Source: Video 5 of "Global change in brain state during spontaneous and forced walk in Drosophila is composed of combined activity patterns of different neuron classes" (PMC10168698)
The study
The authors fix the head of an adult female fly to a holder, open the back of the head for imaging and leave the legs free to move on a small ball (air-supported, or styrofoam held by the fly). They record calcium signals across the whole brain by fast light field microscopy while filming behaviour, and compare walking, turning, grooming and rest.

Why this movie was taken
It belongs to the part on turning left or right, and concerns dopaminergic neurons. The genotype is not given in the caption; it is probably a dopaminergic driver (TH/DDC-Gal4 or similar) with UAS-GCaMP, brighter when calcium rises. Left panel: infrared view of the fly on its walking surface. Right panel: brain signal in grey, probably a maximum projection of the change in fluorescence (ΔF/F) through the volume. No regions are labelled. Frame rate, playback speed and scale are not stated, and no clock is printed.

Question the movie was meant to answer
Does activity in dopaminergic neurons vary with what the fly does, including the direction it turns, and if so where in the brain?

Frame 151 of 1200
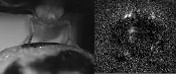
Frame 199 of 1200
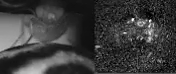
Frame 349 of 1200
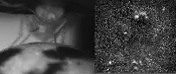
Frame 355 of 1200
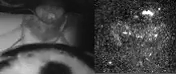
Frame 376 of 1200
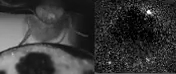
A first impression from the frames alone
A one-sided dopaminergic column lights up in every clear reverse turn. Seen: in all five reverse turns noted (33-41, 133-145, 463-479, 811-817, 1093-1107) the same column brightens more than its mirror site. At 469 it is strong, with a thin ventral process, while most of the centre is still dark. Established: pan-neuronal imaging found turning signals in the posterior slope (PMC6395010). Inference: one dopaminergic neuron or a small group carries turn direction separately from the shared walking drive, either steering or reporting the turn. The repeated site and arbor-like shape argue against noise.

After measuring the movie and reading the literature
Mirrored dopamine neurons signal turn direction in flies
In one walking fly, a column of dopamine-neuron signal on one side of the brain brightened more than its twin in all five brief turns one way, and the twin was usually brighter in turns the other way, which is the result this movie was published to show.

Three limits come first. This is one fly, there is no calcium-insensitive channel, and legs were not tracked. Cause is therefore untested.

Dopamine neurons brighten broadly whenever the fly walks. The first reader noticed a column beside the midline, on one side, that brightens in five brief turns against the usual direction. It is there: the image-left column exceeds its mirror site in 5 of 5 listed turns, by 19 to 90 grey levels. The event at 811-817 is weak. Across the movie the left-right difference follows signed ball rotation (r=0.66; no circular shift exceeds 0.24), remains at r=0.60 without the five events, and is hardly explained by movement energy (R2 0.53 with rotation, 0.07 without).

The phrase 'always the same side' needs a correction, because the listed turns all go one way. In opposite bouts the right column is favoured in 12 of 16, but a fresh shift towards it appears in only 9 of 16, near chance. The left column alone is mostly driven by walking, so direction lies in the comparison between sides. Normalising by total brightness lowers r to 0.34, and some right-side bias could be unequal gain. Two left-biased rises have no clear turn, and two brief reverse jitters have no effect.

Motion is an unlikely cause: fixed spots do not shift sideways with the left-right difference (|r| up to 0.13), and control boxes off the column reach |r|=0.34. Focus was not tested. Of three other movies, the dopaminergic one shows a weak effect of the same sign; the octopaminergic and serotonergic ones show none, but those tests are weak.

The source paper settles identity as far as it can be settled. The caption of this movie says it shows PPM2-LW neurons active during turning. Figure 5A shows the same mirrored, two-lobed columns beside a matched neuron, and Figure 5B and its supplement plot a significant side difference. The lateralization disappears in forced turns, and PPM2-LW activity at walk onset differs between spontaneous and forced walk. That argues against a simple movement report. The lag of 2-4 movie frames cannot separate steering from reporting, since indicators are slow.

The nearest earlier paper opened, PMC6395010, reports turning components pan-neuronally, without this cell type in the passages read. The reader's inference of a dopaminergic turn signal separate from walking drive is supported, with cell number and cause open, and it is the authors' own published conclusion. Nothing new remains beyond event counts in one fly.

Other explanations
1) Brain displacement or focus change (about 4%). For: no calcium-insensitive channel; whole-panel registration failed; one of six fixed spots moves with rotation (r=0.38 in x, 0.47 in y). Against: across all six spots, x position correlates with L-R at |r| of 0.13 or less; control box pairs off the column reach at most |r|=0.34, against 0.66 on it. Focus was not tested. 2) Walking drive with a fixed gain difference between sides (about 3%). For: the opposite-direction bias could partly be higher gain on the right, as L and R both rise in walking, and gain-normalised r is only 0.34. Against: L exceeds R in 5 of 5 listed turns, and R2 falls from 0.53 to 0.07 without rotation. 3) Another dopaminergic type in the same place, such as PPM2-VI or WED-DA (about 3%). Against: their Fig 5A shapes differ. 4) Noise: rejected; no circular shift reaches the observed r, with or without the five events.

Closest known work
PMC10168698 (opened, source): same cells, same movie, same claim, across flies; nothing is left as new beyond event-by-event numbers for one fly. PMC6395010 (opened by keyword): light field study in which pan-neuronal components in the posterior slope correlate with turning, and TH-Gal4 activity with walking; the passages read do not tie a dopaminergic neuron to turn direction. PMC4917559 (not opened, abstract only): review placing the lateral accessory lobe in locomotor control; no dopamine recording.

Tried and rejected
Whole-panel phase registration gave implausible shifts of about 30 px on several frames and was discarded; spot centroids were used instead. A fixed-gain walking explanation was tested and found insufficient, though not fully excluded. My earlier statement that turn peaks lie 11-44 rest SDs out used only the quietest stretch and is withdrawn. Four literature searches returned no other recording of PPM2-LW during turning.

